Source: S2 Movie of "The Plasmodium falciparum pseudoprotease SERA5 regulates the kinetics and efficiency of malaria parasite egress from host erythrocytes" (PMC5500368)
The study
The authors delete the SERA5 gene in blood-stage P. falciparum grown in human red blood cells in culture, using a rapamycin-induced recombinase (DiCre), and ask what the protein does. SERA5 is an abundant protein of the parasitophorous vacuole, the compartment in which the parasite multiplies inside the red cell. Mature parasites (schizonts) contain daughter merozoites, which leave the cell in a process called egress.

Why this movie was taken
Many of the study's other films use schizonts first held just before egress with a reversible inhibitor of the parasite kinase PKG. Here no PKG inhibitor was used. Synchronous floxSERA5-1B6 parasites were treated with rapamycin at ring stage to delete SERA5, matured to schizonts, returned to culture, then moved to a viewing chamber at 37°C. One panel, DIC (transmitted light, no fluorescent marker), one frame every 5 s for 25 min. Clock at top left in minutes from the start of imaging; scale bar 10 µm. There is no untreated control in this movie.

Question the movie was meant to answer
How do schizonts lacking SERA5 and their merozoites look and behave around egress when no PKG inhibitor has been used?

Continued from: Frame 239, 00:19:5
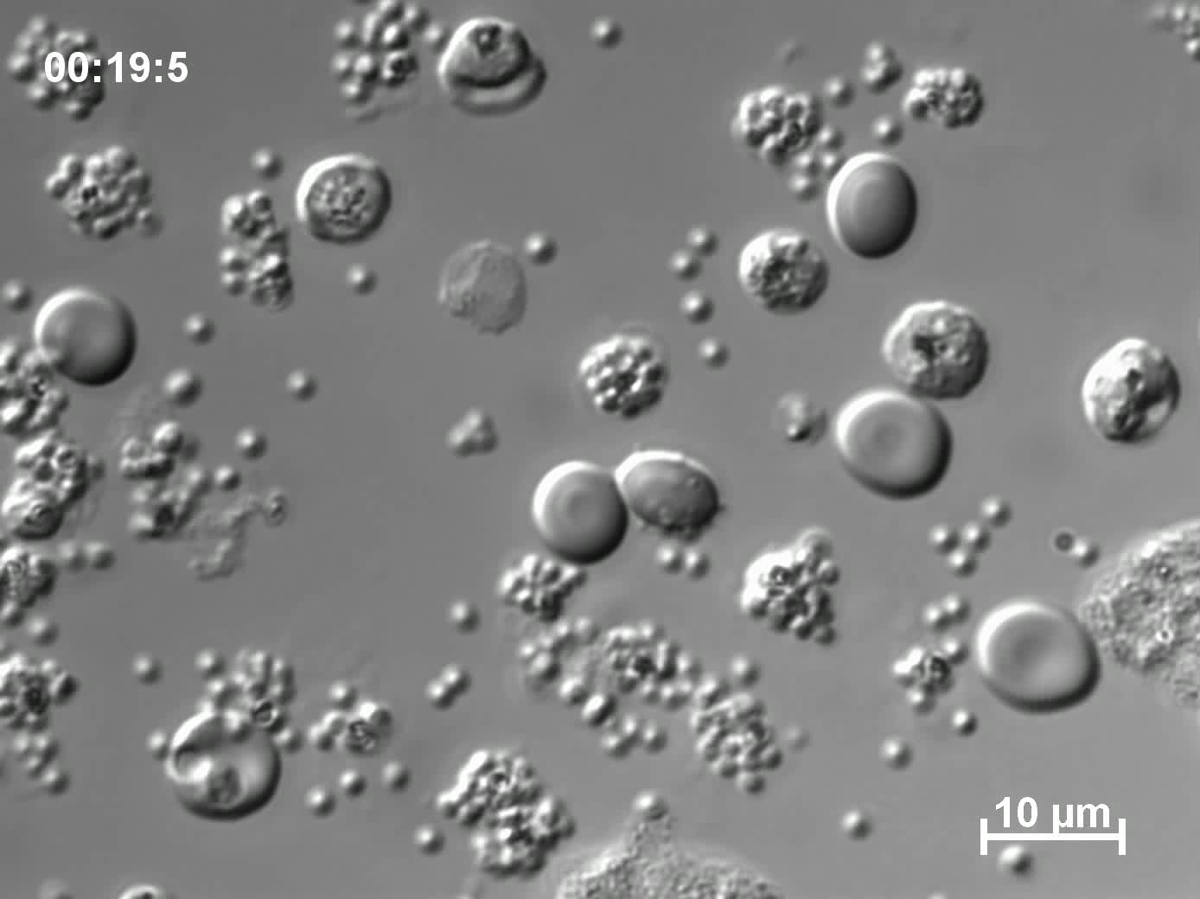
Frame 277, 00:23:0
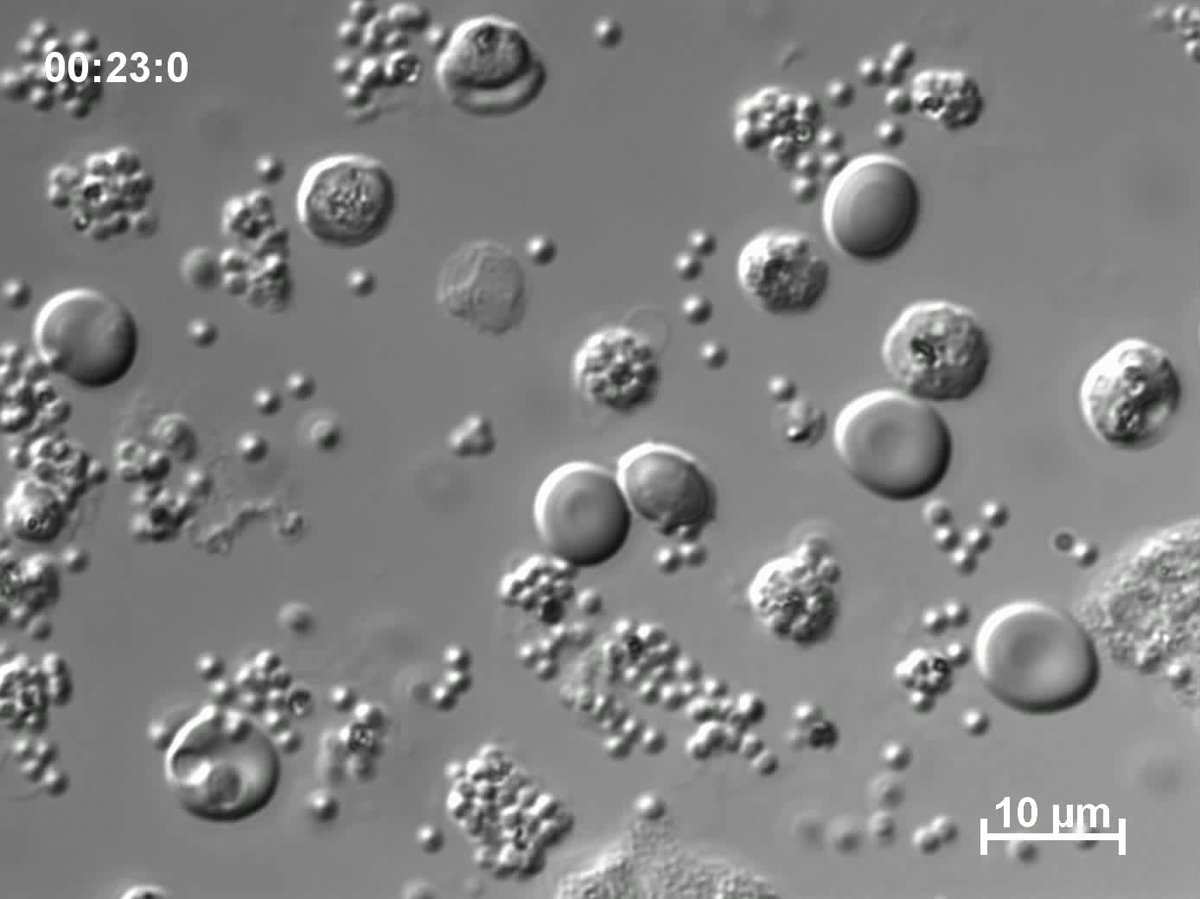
The merozoites stay linked even after the residual body leaves them. In the far bridged cluster, the haemozoin swings out with two or three merozoites at about 21.8 min, swings back to the edge by 22.3 and stands clear again by 22.6. The return swing suggests an unseen tether, which may then have given way. Its other siblings remain as a chain, so attachment to the residual body cannot be what holds most of them. The neighbouring merozoites still line the translucent sheet, which fits tethering by membrane remnants, with adhesion between merozoites perhaps joining the chain.

The recently ruptured schizont keeps its merozoites packed just over five minutes after its edge vanished. A thin, rounded outline bulges from one side and a second faint film trails from the opposite side, probably parts of the emptied red cell membrane or vesicles from it. This favours incomplete membrane breakdown or clearance, though DIC cannot tell host from vacuole membrane.

The spiky red cell turns with merozoites still beneath it, but I see no entry. Loose merozoites near the lower right probably drifted in, and the other enclosed schizonts remain intact.

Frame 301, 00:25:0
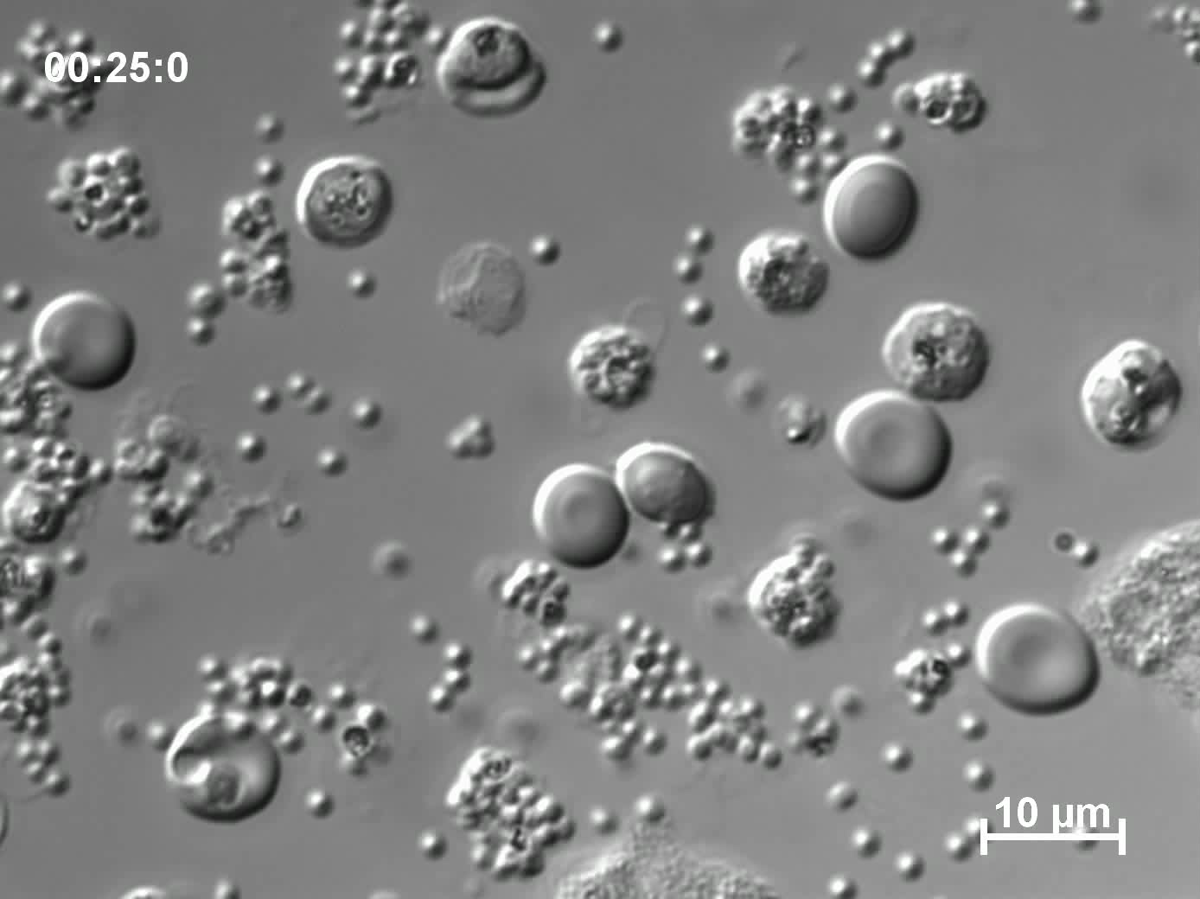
The merozoites of the schizont that ruptured on film are still packed just over seven minutes after its edge vanished, in a footprint no wider than the cell they came from, with the thin, rounded outline still bulging beside them. Such lasting confinement fits membrane that opened but never cleared, though adhesion remains possible. The bridged clusters keep their open, chained arrangement around their sheet, and the ragged sheet lies where it snagged beside the left-hand cluster. The freed residual body has barely moved while loose merozoites pass, so it is probably stuck to the floor or still weakly tethered.

What dispersal there is comes late and piecemeal. Three merozoites beside the cluster that began in a ghost near the top right straighten into a short chain and stand clear of it by about 24 min, still linked to each other. More single merozoites also lie free at the left and lower right. Several come into focus as they arrive, so they are probably settling from the fluid rather than leaving these clusters. The few merozoites beneath the spiky red cell stay there without visible entry; merozoites lose invasive competence within minutes of egress [PMC13212327], so many here may already be too old.

The other enclosed schizonts end the movie intact. Overall, rupture can occur without SERA5, assuming deletion was complete, but merozoites often stay together; attributing that to SERA5 loss needs a control.

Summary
Each schizont holds daughter merozoites inside a vacuole within a red cell. Egress must breach both membranes and then separate the merozoites, which normally takes seconds. In these rapamycin-treated parasites, rupture is sudden but separation is often poor. At 0 min many merozoites already sit in tight clusters, with few free. At about 1.9 min the ghost membrane around one cluster near the top right ruptures within 5 s, yet its merozoites stay grouped. From about 3 to 16 min the clusters stretch, swing loose arms and exchange small linked groups, and one bridges to its neighbour. Only one schizont that began the movie enclosed visibly ruptures, within 5 s at about 17.8 min. One merozoite drifts off; the rest remain packed at 25 min, in a footprint no wider than the original cell, beside a thin, rounded outline. Translucent films appear beside a left-hand cluster from about 4.3 min and within the bridged clusters by about 16 min, probably host or vacuole membrane. Free merozoites increase late, many apparently settling from the fluid. The other enclosed schizonts followed stay intact, and no invasion is visible.

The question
The movie answers this partly. Without a PKG block, schizonts can still rupture, but merozoites commonly remain clustered for minutes. The 0 min frame shows clusters formed before filming; 4.4 and 13.3 min show their persistence and rearrangement; 19.5 and 25 min show the newly ruptured schizont still packed. Clustering therefore does not require PKG inhibitor treatment. Incomplete membrane breakdown or clearance is the likeliest tether, with adhesion possibly contributing. This movie alone cannot show that SERA5 loss is the cause, since there is no untreated control and deletion is not visible here. The study's companion film made with a PKG block (S1 Movie) does have one: control merozoites separate within about 5–30 s of rupture, while SERA5-null schizonts turn into packed rosettes that hold for at least a minute, much as here. That makes SERA5 loss a likely cause, in line with an important but non-essential role in egress [PMC8167364]. This movie cannot measure egress timing or frequency: only one complete rupture was seen, and dispersed merozoites may have left the field.

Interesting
1. Merozoites stay chained after haemozoin leaves the far bridged cluster with two or three of them (about 21.8–22.6 min, swinging back once). Attachment to the residual body therefore cannot hold most of them. I am fairly confident of the separation, less so of what replaces it as a tether. Labelled vacuole and red cell membranes, or electron microscopy, could tell membrane from adhesion.

2. Merozoites link across neighbouring clusters (about 5 min onward), two drifting singles come to rest together (about 9.5 min), and a trio tumbles as one until it settles at about 16 min. Their surfaces may be abnormally sticky, perhaps through incomplete processing or shedding of surface proteins. This is tentative, because debris could also glue them and cells can settle side by side. Differently labelled parasite lines, surface-protein blots and gentle shear could test it.

3. Merozoites touch red cells repeatedly without visible entry: an arm of a cluster reaches the large red cell at the right for over a minute (about 5.4–7 min), and several lie beneath the spiky red cell by 20–25 min. They may attach but fail to invade, have lost competence with time outside the cell, or simply have settled there. Confidence in an invasion defect is low. Invasion assays with mechanically separated merozoites and untreated controls would test it.

